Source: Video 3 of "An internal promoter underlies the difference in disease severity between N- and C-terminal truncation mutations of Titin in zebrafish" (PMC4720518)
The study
The authors use CRISPR/Cas9 to make zebrafish lines with truncating mutations at different positions in ttna, a zebrafish gene for the giant muscle protein Titin, and ask how the position affects heart and skeletal muscle.

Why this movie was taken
It is a motility test. Embryos were tapped gently with a whisker. The morpholino (label "Internal ATG MO") blocks translation and was designed against a candidate start codon inside ttna, far downstream of the usual one; it was injected at the 1-2 cell stage. "N3/N3" means homozygous for n3, a 2 bp deletion predicted to truncate the protein in its N-terminal part (I-band region). "Control" marks the comparison condition. The caption also lists wild-type fish. Genotype is at top right, treatment at bottom left and a clock at top left (unit not printed, apparently seconds; it may restart between clips). Ordinary light, no fluorescent marker. The embryo lies over printed concentric rings. Age (probably 72 h after fertilization) and scale are not stated for this movie.

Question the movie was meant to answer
How do embryos of each genotype and treatment respond to touch, and does the morpholino change their movement?

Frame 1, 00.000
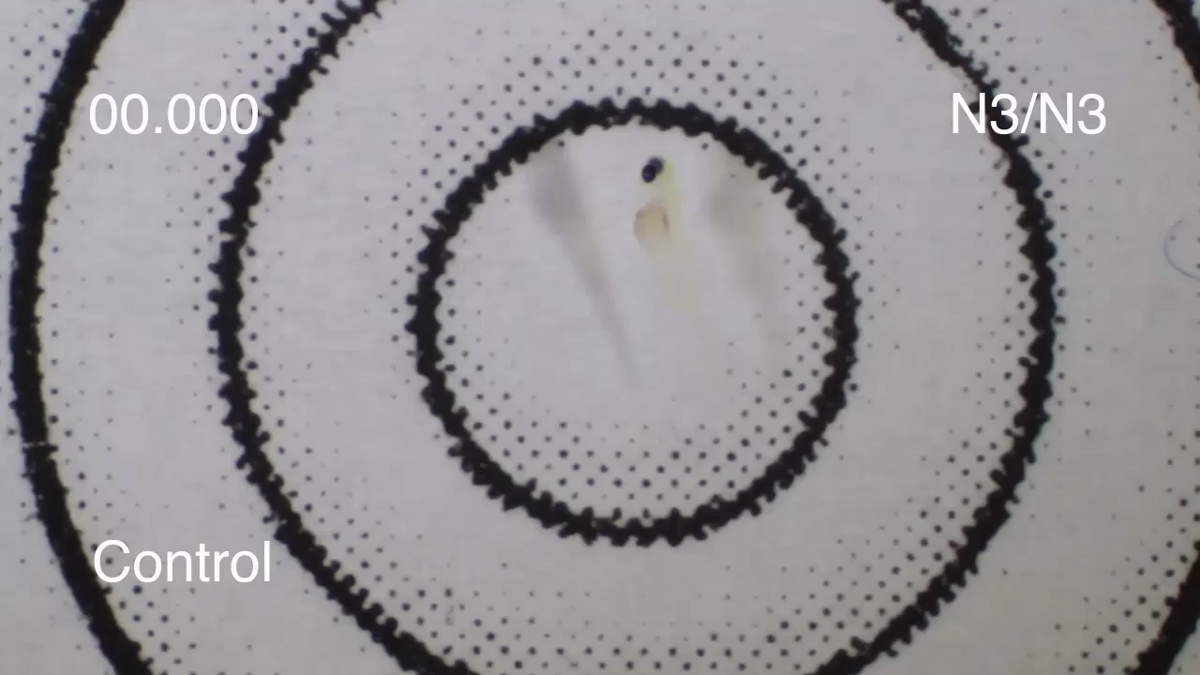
A zebrafish touch-escape circuit is at rest here, with skeletal muscle as the part under test. Normally, a touch excites sensory neurons in the skin (trigeminal in the head, Rohon-Beard in the trunk). They drive hindbrain and spinal neurons, and motor neurons then make the trunk muscle of one side contract, bending the body within milliseconds before alternating tail beats carry the fish away. Each beat depends on sarcomeres, in which Titin spans from Z-disc to M-line, acting as a spring in the I-band and anchoring to the thick filament in the A-band.

The n3 deletion should stop full-length Titin from ttna early, in the I-band region. If translation can also start at the downstream codon, on the same mRNA or on a shorter one from an internal promoter, a protein carrying the C-terminal part might still be made and support the muscle. Blocking that codon tests this idea; this embryo, n3 homozygous and labelled control, is the comparison.

The embryo lies within the innermost ring, probably on its side, because one dark eye shows and the belly bulges to one flank. The belly is probably yolk, with reddish streaks near its front that could be pooled blood. The trunk soon fades into the background, but two tapering shadows, probably the embryo's own, suggest a straight, relaxed body. Heart function cannot be judged at this scale. No response is visible yet, and a single still cannot show whether the muscle can contract.

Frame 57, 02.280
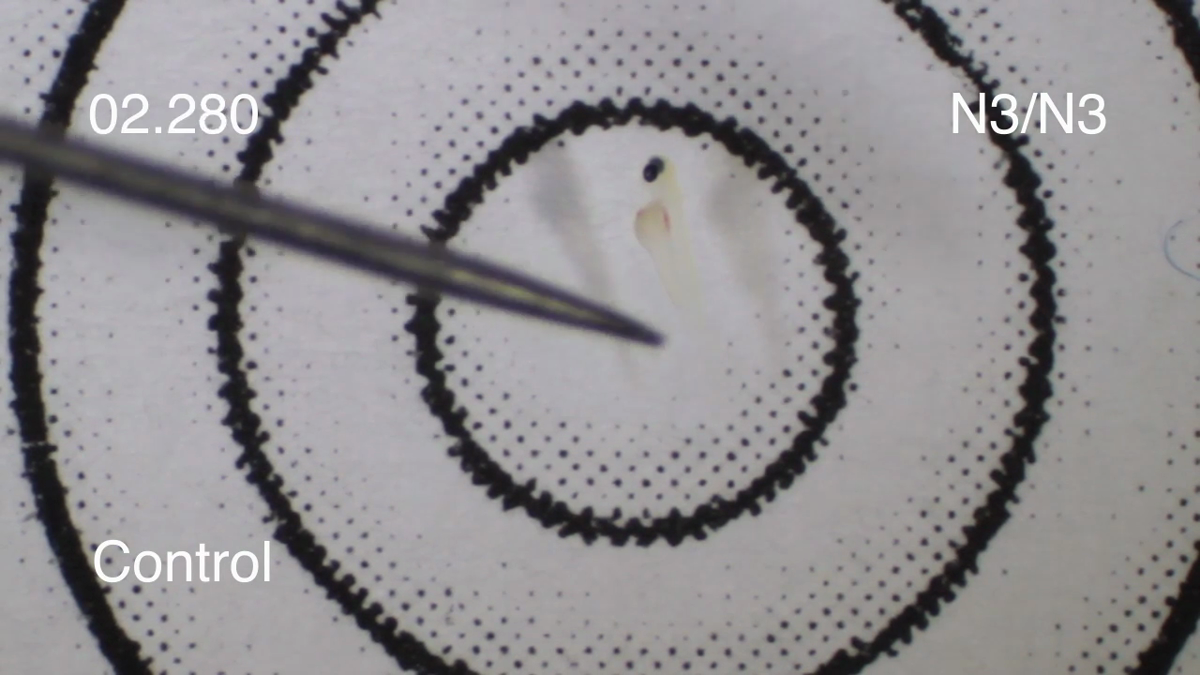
The n3 homozygote is still at rest and its touch circuit has not yet been tested: the whisker has moved in over the embryo but is still above the water. During more than a second before the probe appears, the embryo makes no visible swimming movement. That says little about its muscle, because wild-type embryos also rest between bouts.

The whisker tip now hangs beyond the belly, close to where the transparent tail should be, and the water surface beneath it is undisturbed. Rohon-Beard endings in the skin there would carry a touch to the spinal cord and hindbrain, but they have probably not been stimulated.

The eye and belly keep their position and outline, and the body's paired shadows keep their form, so there is no visible bend of the trunk and no roll. An escape bend normally starts within milliseconds of contact, so stillness before contact is neither evidence of paralysis nor of health.

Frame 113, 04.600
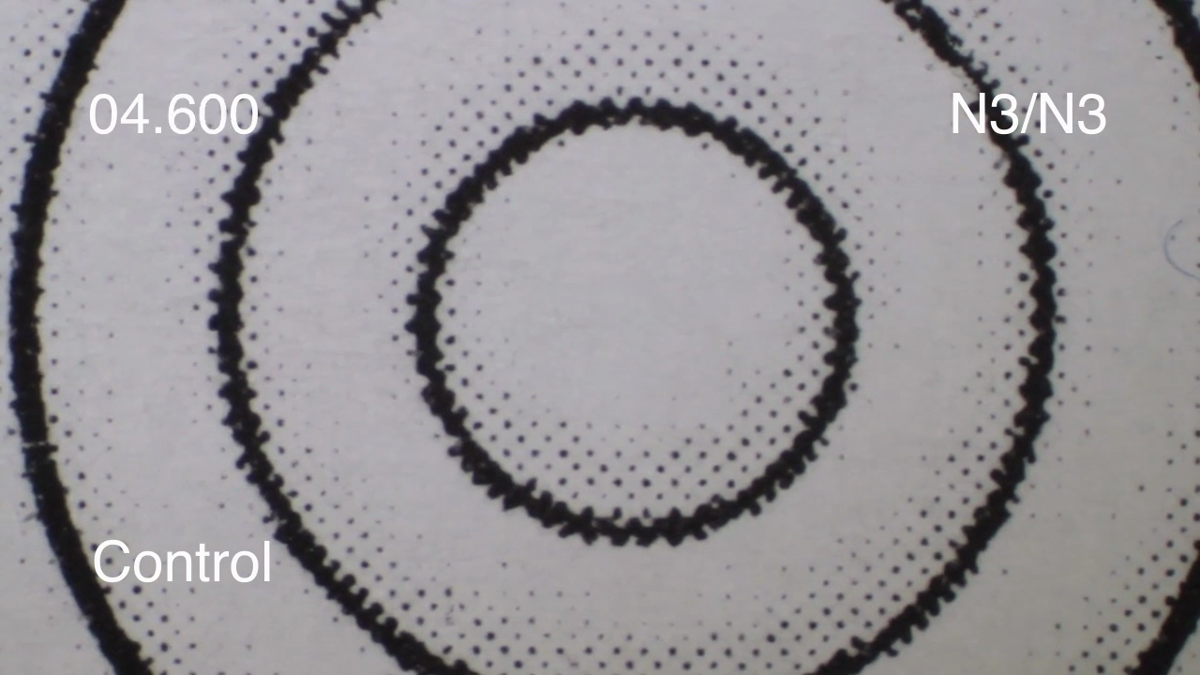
The n3 homozygote makes a successful escape: its sensory-to-motor circuit fires and its trunk muscle produces forceful movement. The whisker enters the water at about 02.7, and the embryo stays in place for almost half a second while the probe lies beside its trunk and tail. It is still there at 03.160, shoots head-first over the inner ring at 03.200 and is gone from view by 03.240.

Leaving within about 0.08 s of the first visible movement, straight ahead and away from the probe, is hard to explain by pushing. The whisker tip drifts slowly toward the trunk just before the escape, which is probably when it touches, but between 03.160 and 03.200 the embryo moves several times farther than the tip. The touch itself and the first body bend are not resolved.

The early truncation therefore leaves trunk sarcomeres working well enough for a fast start. A C-terminal Titin made from the internal start could explain this, but so could exon skipping or the related gene ttnb; the morpholino comparison must test the first idea.

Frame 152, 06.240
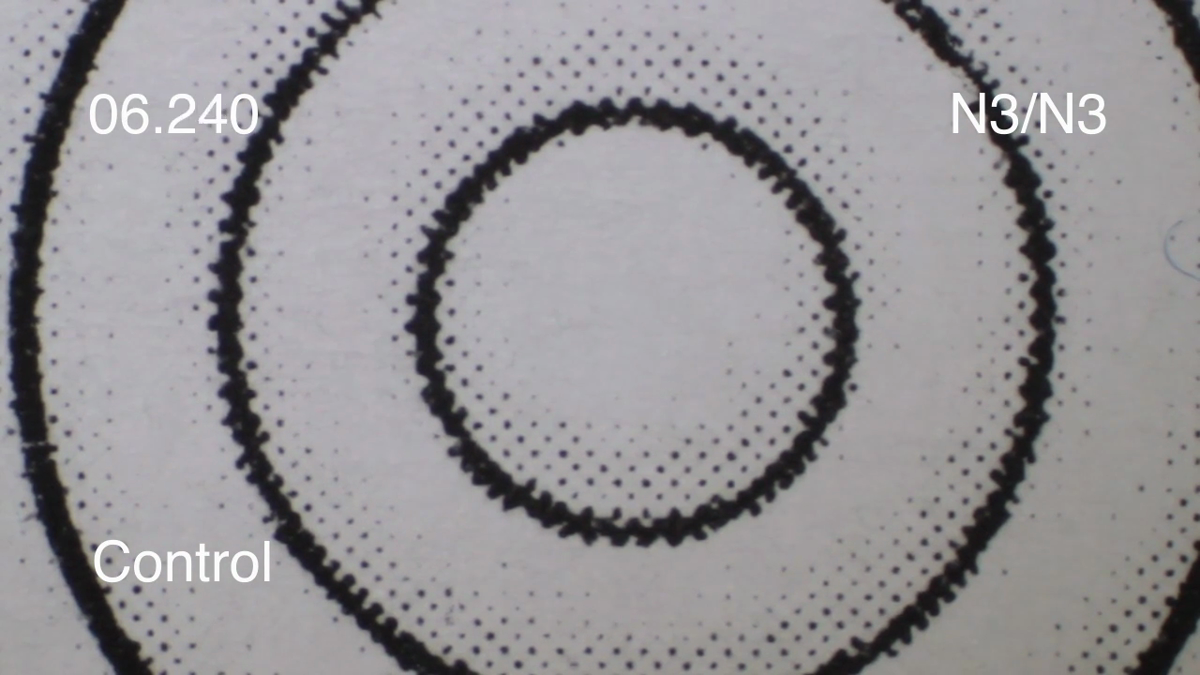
The n3 homozygote stays out of view for this whole interval, with no eye or belly reappearing over the rings, so nothing new can be read about its muscle. Its continued absence fits a completed escape: in wild-type larvae a touch typically triggers a short swimming bout, after which the fish settles wherever it stops. Whether this embryo is still swimming or already resting cannot be seen, so the clip shows a rapid departure but not how coordinated or sustained the tail beats were. A subtle weakness, such as early fatigue of the sarcomeres, could go unnoticed.

The working conclusion, that this mutant's trunk muscle can power an escape, rests on one embryo and awaits the morpholino comparison.

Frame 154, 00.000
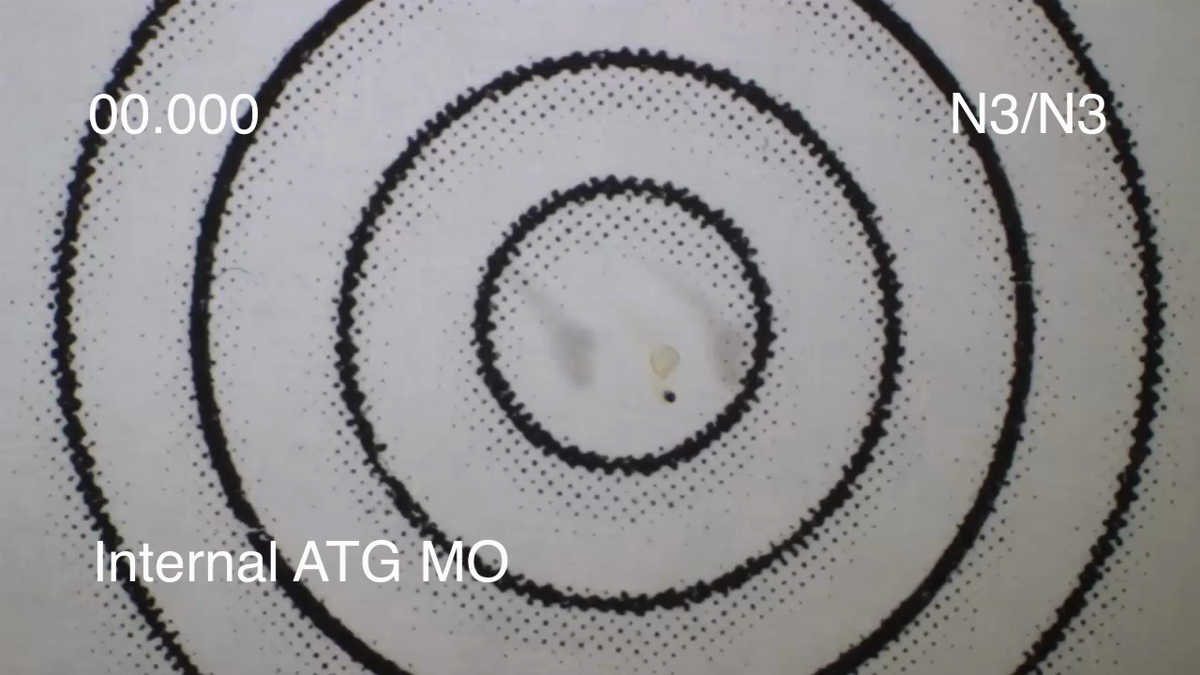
This is a new animal and a new test: an n3 homozygote injected with the internal-start morpholino, now resting before touch. The morpholino should stop ribosomes from starting at the downstream codon. In zebrafish an internal ttna promoter can supply a short Titin, Cronos, with the A-band and M-band parts (PMC12854356), so the blocked codon may lie on a separate, shorter mRNA. If such a C-terminal Titin is what let the uninjected mutant escape, this embryo's sarcomeres should lack it and its tail beats should be weak or absent. Ribosomes already elongating are thought to displace a morpholino bound inside a coding region, so full-length Titin in wild-type fish should be largely spared.

The embryo shows one dark eye spot, suggesting it lies on its side, next to a yolk-filled belly without the clear reddish streaks of the first animal. Its faint trunk is hard to trace, but two tapering shadows, probably its own, suggest a gently curved, relaxed body. Neither stillness nor posture reveals paralysis yet. The field is wider here, so any escape must be judged against the rings.

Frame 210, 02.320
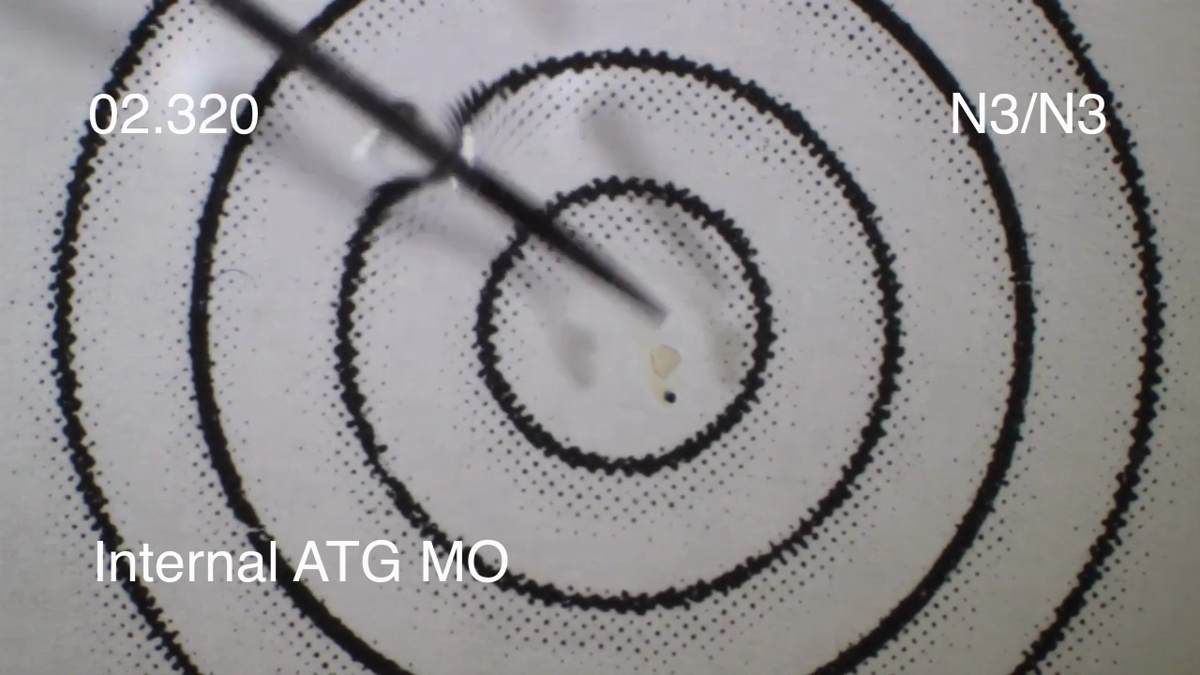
The morpholino-injected n3 homozygote is still at rest as its touch test begins, and its muscle has not yet visibly responded. The eye and yolk-filled belly hold their place throughout, with no spontaneous swimming. That is uninformative before the stimulus, since the uninjected mutant also lay still until the probe entered the water.

The whisker is above the water at 01.960 and through the surface by 02.320, its tip just behind the belly, where trunk skin should carry Rohon-Beard endings. The whisker casts paired shadows too, which supports reading the two tapering shadows as the embryo's own. The embryo's shadows keep their form, so no large trunk bend is apparent.

Contact is not certain, and an escape could begin just after this moment. If touch is confirmed and the body stays still, that would fit contractile failure, but failed sensory or motor signalling or morpholino toxicity would look the same.

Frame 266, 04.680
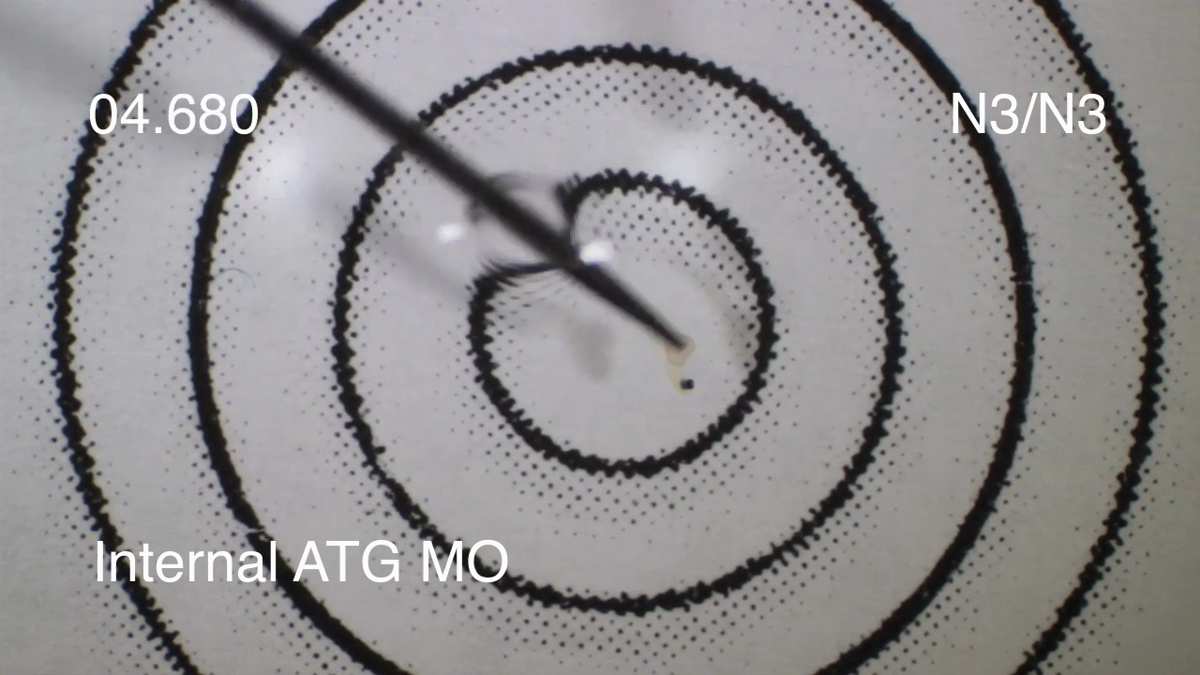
The morpholino-injected n3 homozygote fails to escape, which fits trunk muscle that can no longer produce effective tail beats. The whisker works around the head, belly and tail region for most of two seconds, lying against the head at 03.480 and overlapping the belly at 04.680, yet the embryo stays in the inner ring. The uninjected mutant waited about half a second beside the probe, but once it moved it was out of view within about 0.08 s.

The only clear displacement is a single small step, about an eye's width or two, between 03.600 and 03.680. It comes exactly as the whisker, resting against the head, sweeps back along the body toward the tail, and the embryo stops when the whisker stops. That is what a pushed body does, though a feeble twitch cannot be excluded. The paired body shadows show no large trunk bend.

If C-terminal Titin from the internal start normally rescues this mutant, its loss could leave thick filaments poorly anchored. Failed sensation, failed motor drive or morpholino toxicity remain possible; injected wild-type fish would test the last.

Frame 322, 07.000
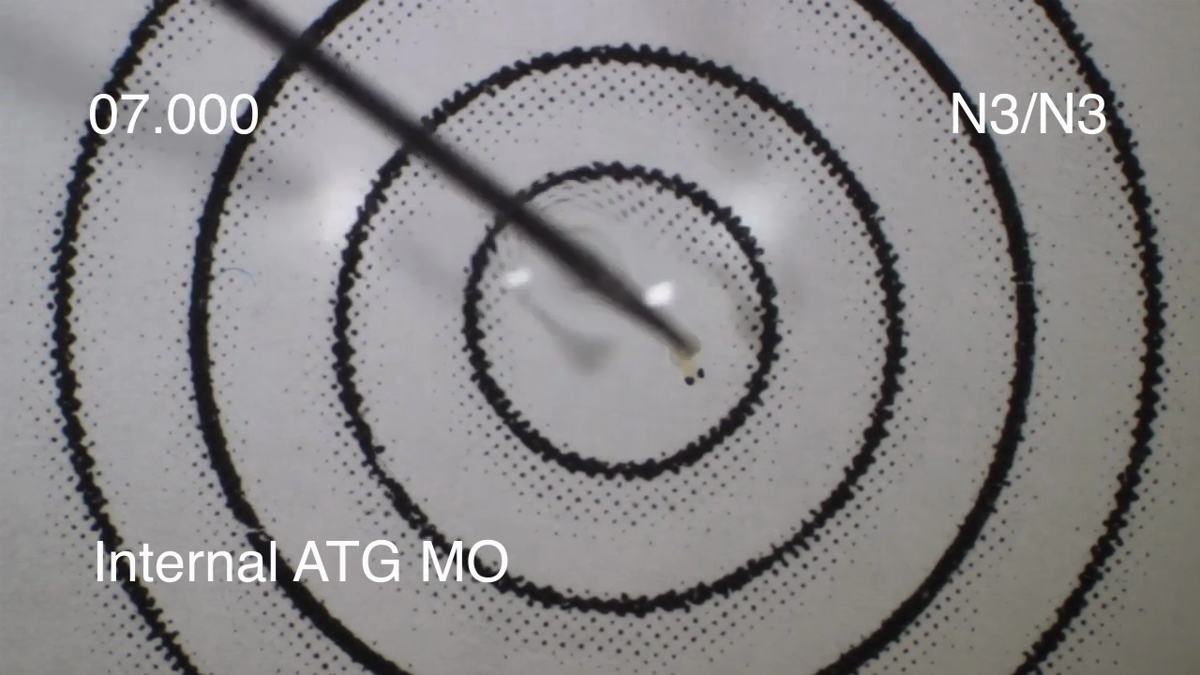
The morpholino-injected n3 homozygote still does not escape, even after repeated prodding, so a missed touch is now a much weaker explanation. The whisker tip overlaps the head or belly several times, yet the embryo stays within the inner ring for more than two further seconds.

Its two clear shifts, each about a quarter of the inner-ring radius, occur only while the whisker sweeps across it. Between 05.360 and 05.440 the embryo moves the same way and about as far as the tip; between 05.920 and 06.040 the tip pushes back against its head, and the embryo is carried along and rolls, showing one eye before and two afterwards. Each time it stops when the whisker stops, and it then stays put through 07.000. This is a body pushed and turned passively rather than driven by tail beats, though a very small twitch could be hidden within a push.

Weak or absent trunk force fits loss of a C-terminal Titin that would otherwise help hold thick filaments in register. Sarcomeres are not visible, however, and failed nerve signalling or morpholino toxicity would look the same.

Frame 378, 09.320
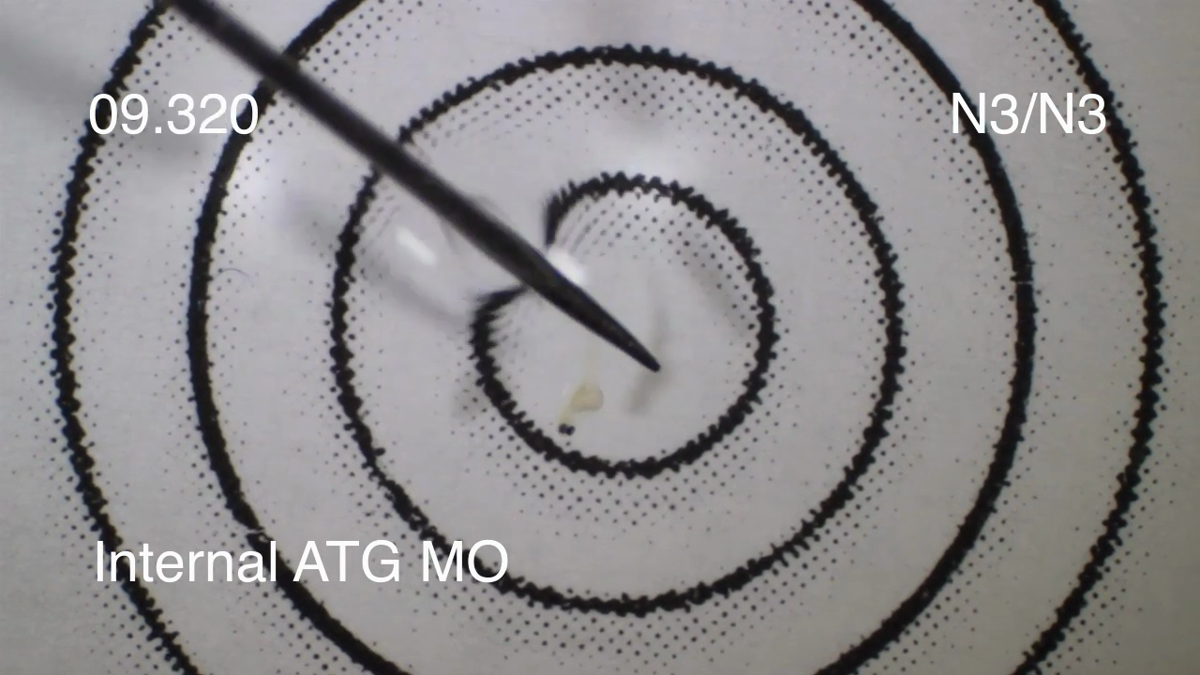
The morpholino-injected n3 homozygote still makes no escape, and even its largest displacement is imposed by the whisker. As the whisker sweeps across and back between 07.200 and 07.960, the embryo shifts and turns the same way, then holds nearly still with the tip beside its belly.

Between 09.040 and 09.240 the whisker presses against the head and belly and sweeps across the ring. The belly travels with the tip, in the same direction and by about the same distance, while the head swings farther, almost one inner-ring radius, so the body pivots to a new heading. When the whisker then draws back, the embryo stops at once and does not coast or beat away. A push by the probe explains this well; a weak contraction hidden within it cannot be excluded, but nothing requires one.

The embryo remains inside the inner ring, unlike the uninjected mutant, which left view. A faint pale streak behind the belly, the trunk, and its shadow show no sharp bend. Strongly reduced trunk force therefore still fits better than normal swimming, and the contribution of missing C-terminal Titin remains an inference.

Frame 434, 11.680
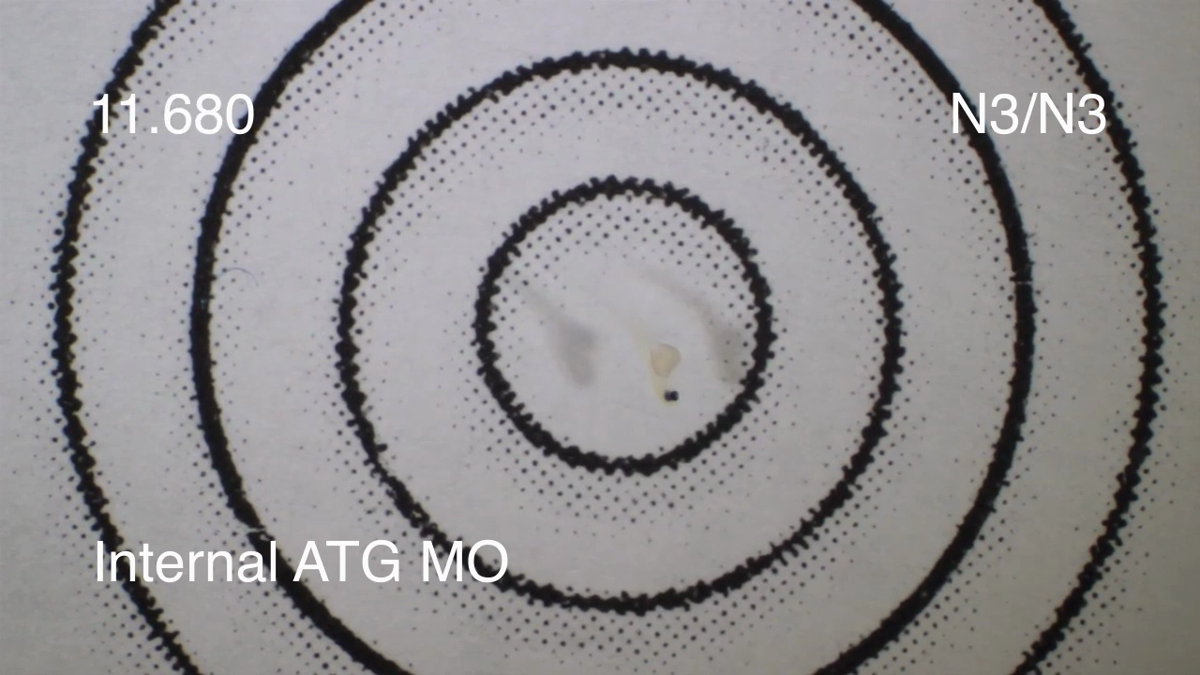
The morpholino-injected n3 homozygote ends its test without swimming away, so weak or absent trunk force remains the best reading. The whisker lifts, re-enters on the other side of the embryo's head and, between about 09.600 and 09.840, pushes the embryo back across the ring by most of an inner-ring radius, turning its head as it goes. The embryo moves with the tip and then stays where it was left. So this shift again needs no contraction, although a feeble one cannot be excluded.

The probe draws away and is out of the water by 10.120, and the embryo does not follow it or react. From 10.480 to 11.680 it stays put, with no delayed swimming. Without the probe, its paired shadows remain, wide at the belly and thin toward the tail. They show a gently curved trunk that does not visibly change.

Stillness after touch alone is normal; the missing escape during repeated contact matters. It fits loss of C-terminal Titin, but injected wild-type fish must test for morpholino toxicity.

